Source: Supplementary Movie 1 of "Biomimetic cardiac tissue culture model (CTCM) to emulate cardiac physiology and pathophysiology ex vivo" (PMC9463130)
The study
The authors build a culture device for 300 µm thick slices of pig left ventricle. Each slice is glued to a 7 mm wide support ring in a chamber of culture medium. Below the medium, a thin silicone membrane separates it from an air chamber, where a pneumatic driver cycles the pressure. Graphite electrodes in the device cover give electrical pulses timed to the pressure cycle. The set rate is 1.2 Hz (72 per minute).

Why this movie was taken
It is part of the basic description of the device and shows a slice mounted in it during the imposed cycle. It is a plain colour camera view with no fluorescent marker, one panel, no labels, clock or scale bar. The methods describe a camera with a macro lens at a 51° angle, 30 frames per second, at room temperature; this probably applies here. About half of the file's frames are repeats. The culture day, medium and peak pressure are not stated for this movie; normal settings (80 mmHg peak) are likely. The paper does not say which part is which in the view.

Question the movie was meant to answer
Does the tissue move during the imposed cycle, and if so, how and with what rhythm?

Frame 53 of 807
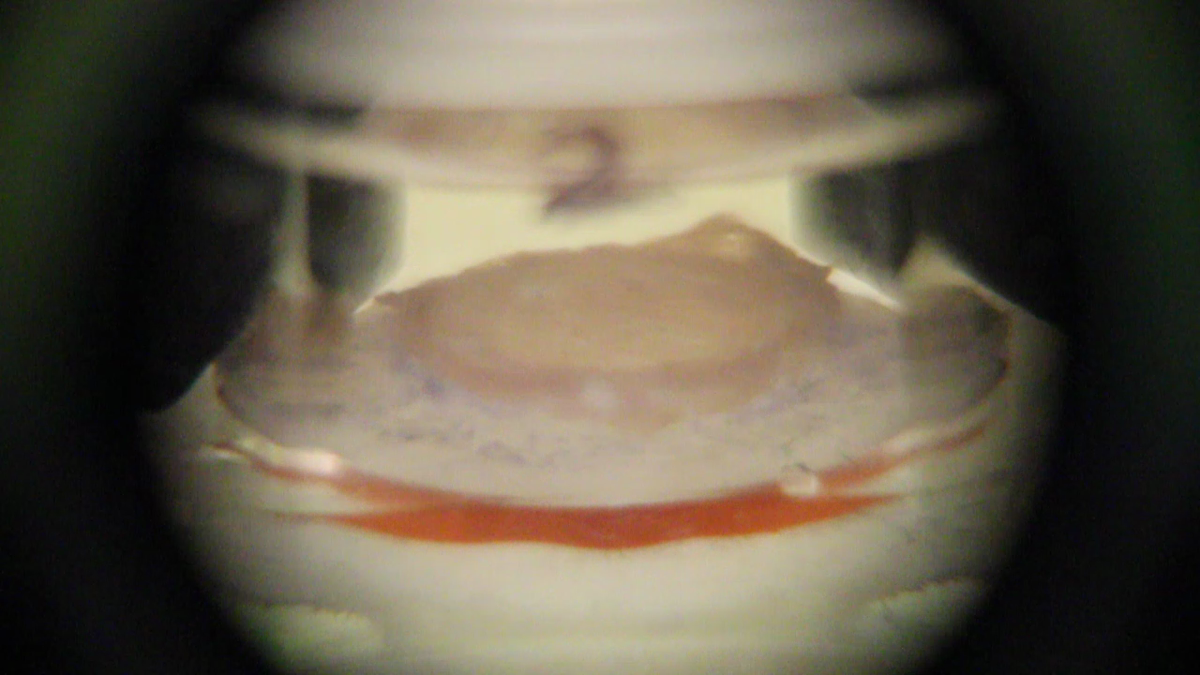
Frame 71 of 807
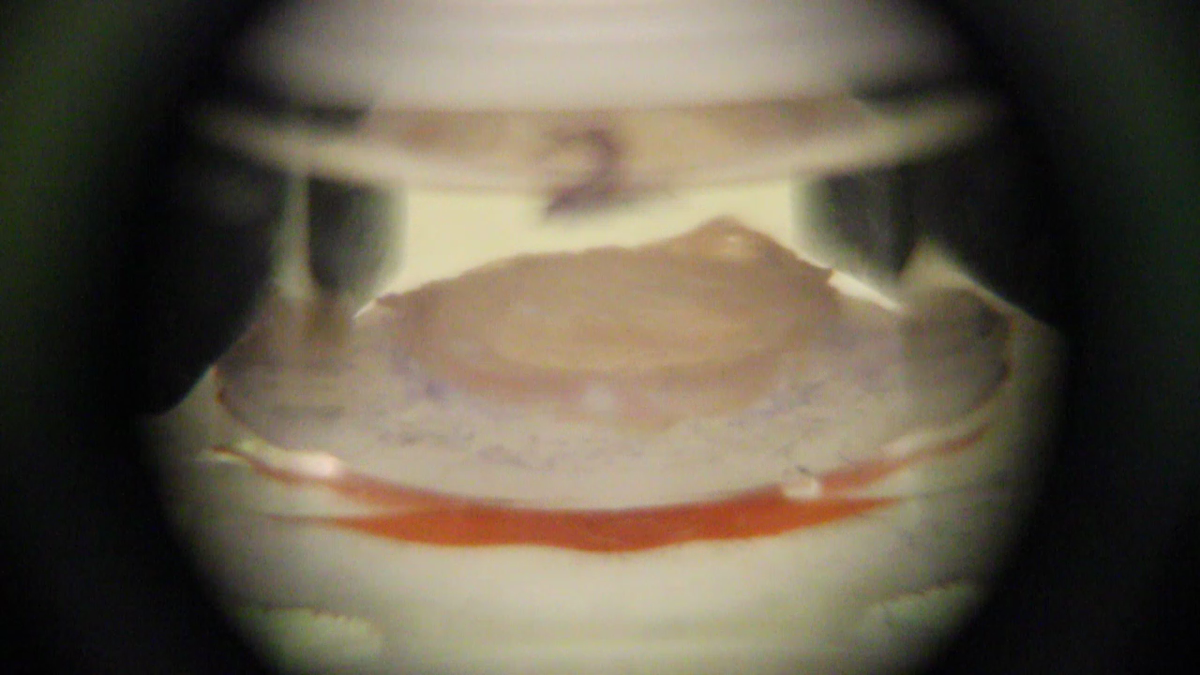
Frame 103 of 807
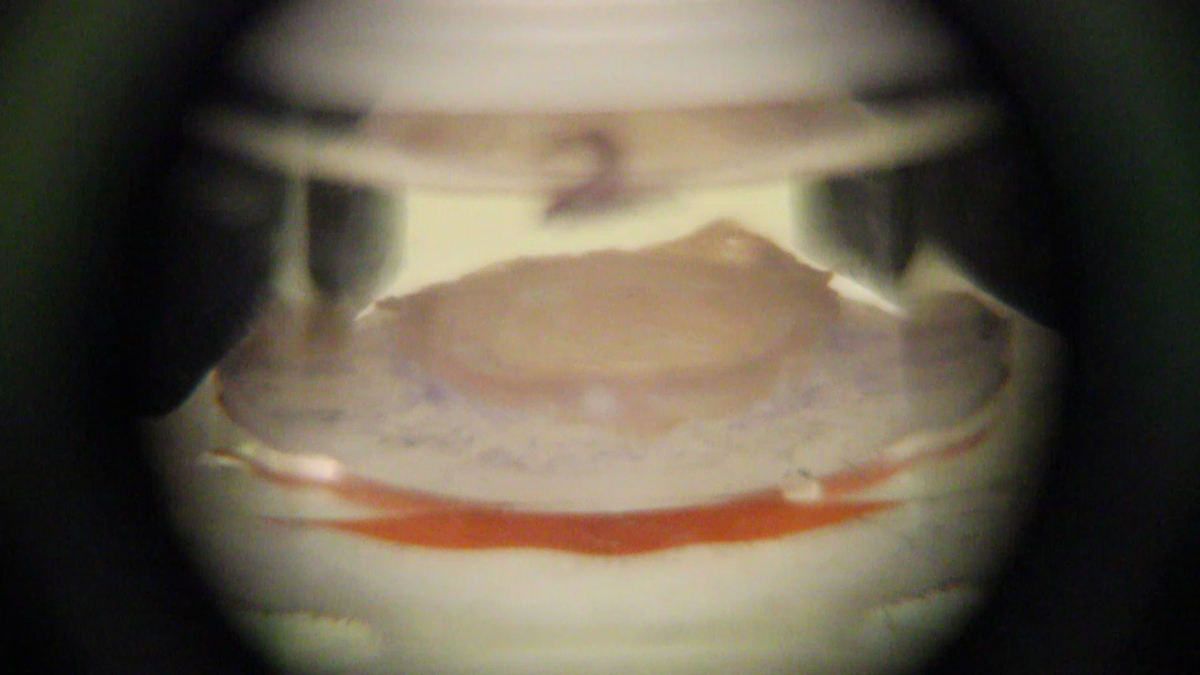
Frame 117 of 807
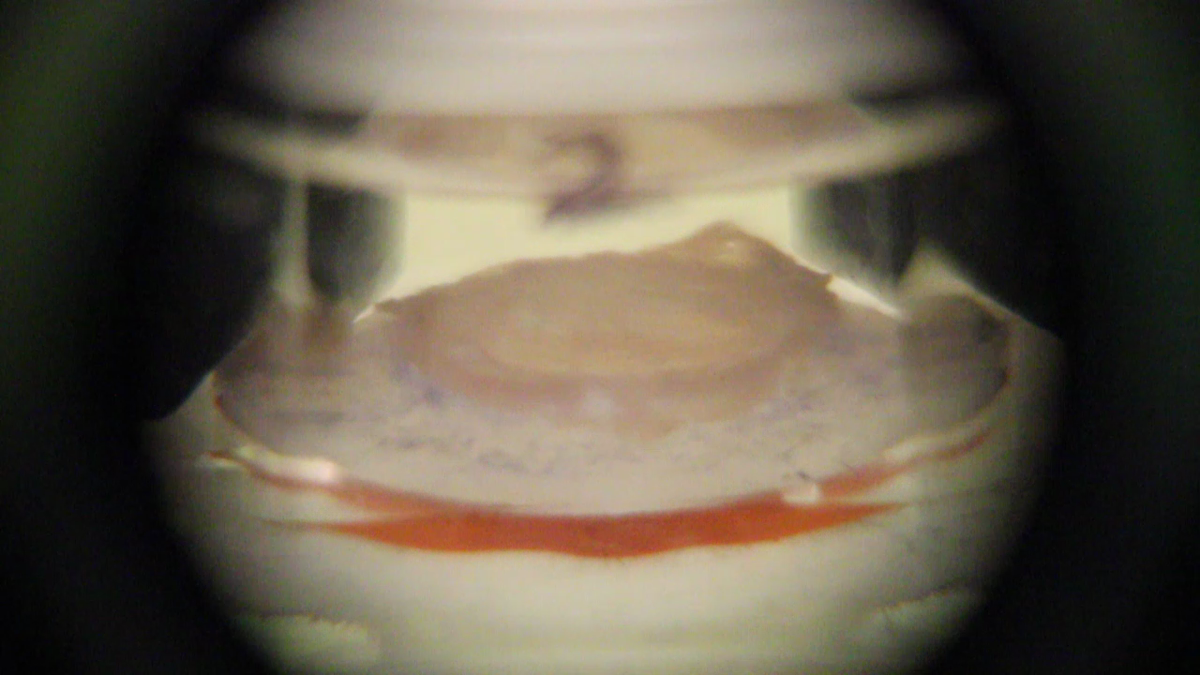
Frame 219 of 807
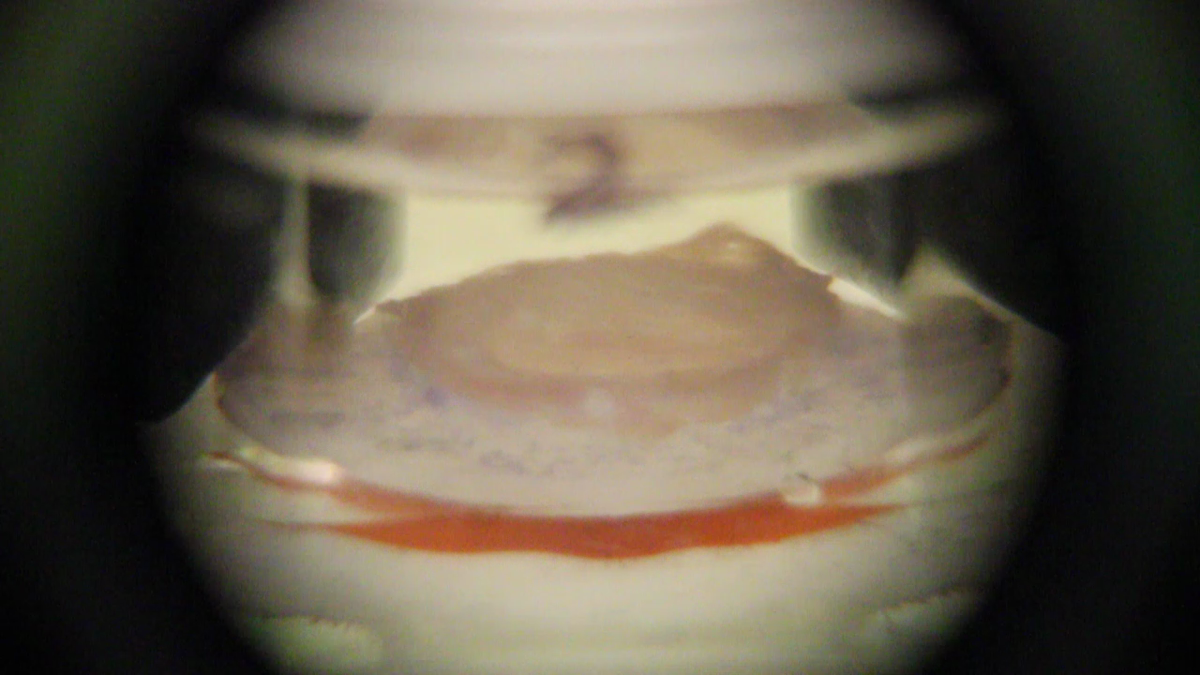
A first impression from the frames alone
The centre rebounds and then keeps sinking slowly while low, but barely moves while raised. Seen in the full-rate viewing recorded in the notes: after each fast drop the centre rebounds slightly, then sinks by about a sixth of the main drop until the next rise, while the raised phase shows almost no drift. This asymmetry is not explained by the background. Inference: it could be viscoelastic creep, air still draining from the chamber, or paced cardiomyocytes shortening slowly against the glued rim. A slow, twitch-like component would be the only candidate sign of active contraction in this movie.

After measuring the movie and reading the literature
Heart slice's slow sinking resembles slowly falling pressure
In all 16 low phases of this one movie the centre of the heart slice drops fast and then keeps sinking slowly until it is lifted again; the paper's own pressure traces, recorded separately, fall slowly over the same part of the cycle, so draining pressure is the likeliest cause and the movie gives no sign that the muscle itself is contracting.

The tests that would settle the cause, a synchronised pressure trace, pacing off and blocked myosin, do not exist for this movie and cannot be run here. What follows separates what is seen from what is inferred, for one slice.

Seen: a pig heart slice glued over a ring is bulged up and let down 72 times a minute. After each fast fall its centre keeps sinking until the next lift, in 16 of 16 low phases: 9 of 9 with the device still and 7 of 7 hand-held ones. In eight complete cycles the rate is 26.5 +/- 3.8 px/s, against -1.1 +/- 1.6 px/s while raised, and the sinking is 16% of the drop. Support and slice rim do not share it, and patches nearer the rim move less than the centre, as a bulging sheet should.

Three details narrow the first reading. The rebound is small: positive in 9 of 9 cycles by one measure but only 7 of 9 by another. A return movement also follows the rise, in 8 of 8. And a blurred edge, probably the medium surface, rings and sinks late in the low phase, in 9 of 9 by slope and 8 of 9 by medians. So the background is not all still.

The paper's figures offer an ordinary explanation. Air pressure falls quickly to about 20 mmHg, then drains to about 6; fluid pressure drops, rebounds, falls steadily, and holds flat when raised. Its tissue traces show the slow tail, about a sixth of the swing in Fig. 2d.

Several results go against a simple match. The slow part is about 60% of the fluid-pressure swing but 16% of the movement. The paper's tissue traces climb while raised; this slice hardly does. An optical-flow trace in Supplementary Fig. 2 has almost no low-phase tail. Sinking was slower in the second half in 5 of 8 cycles, so creep, which pig myocardium is capable of, may contribute.

Active shortening has no positive sign: on median nothing sinks before the drop, but single cycles scatter, and the paper gives two different pulse timings. A reviewer judged the movement mostly passive, and the authors state that loading hides contraction in each cycle.

Conclusion: the observation is right. Of the reader's three options, draining air is best supported (about 80%), creep is a likely contributor, and contraction is neither shown nor excluded. The nearest paper is the source itself, which already plots the tail; only a flat raised phase and a faint bounce are added.

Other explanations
Viscoelastic creep of slice or membrane: about 13% as main cause, likely a contributor. For: pig myocardium relaxes stress with half-time under 6 s; the slight slowing in 5 of 8 cycles. Against: little creep in the raised phase, unless it depends on strain. Seen but not decisive.
Active paced shortening: about 6% as main cause; a small share not excluded. For: Fig. 2f, about 20% more strain with stimulation; contraction would lower the centre. Against: if the pulse comes 100 ms before systole (Results), sinking should start before the drop; median late-raised change is 0.0 px, though single cycles scatter from -6.5 to +1.5. Methods put the pulse at maximum pressure, i.e. at the drop, which removes that test. Pacing in this movie is undocumented.
Camera, support or refraction artefact: about 1%; support, label and rim do not share the shift and motion grades from the rim to the centre.
Different specks in the two phases: would affect only the absolute drop and so the one-sixth ratio; slopes stand.

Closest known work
PMC9463130 (source, opened) is the nearest: same device, plots the low-phase tail of tissue movement and the pressures. Left as new: only the flat raised phase and small tissue rebound measured directly in this movie, a detail of device mechanics. PMC11846740 (opened): passive pig myocardium, stress relaxation half-time under 6 s; constant displacement and slower scale. PMC8859636 (opened, a check, keyword search only, no match for creep, viscoelastic, isovolumic, blebbistatin): different bioreactor. PMC6520377, PMC6328583, PMC10988681 (listings only): other slice cultures.

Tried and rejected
Whole-centre gradient tracking against the movie mean failed because the surface moves about 40 px. Unconstrained speck search mixed specks and noise; phase-specific windows used instead, which limit the allowed positions but not the slope within them. First registration left about 0.2-0.4 px, refined in a check. Surface slope over bins 2-9 was inflated by ringing; repeated on bins 4-9. Claim of strictly linear sinking dropped after the half-phase test. Pooled rebound test is noisy and has two negative cycles. Image difference from the late-low frame shows the low-phase approach and flat raised phase; mean brightness does not. Fig. 2a could not be digitised in code (only the movie is in the sandbox); values read by eye.

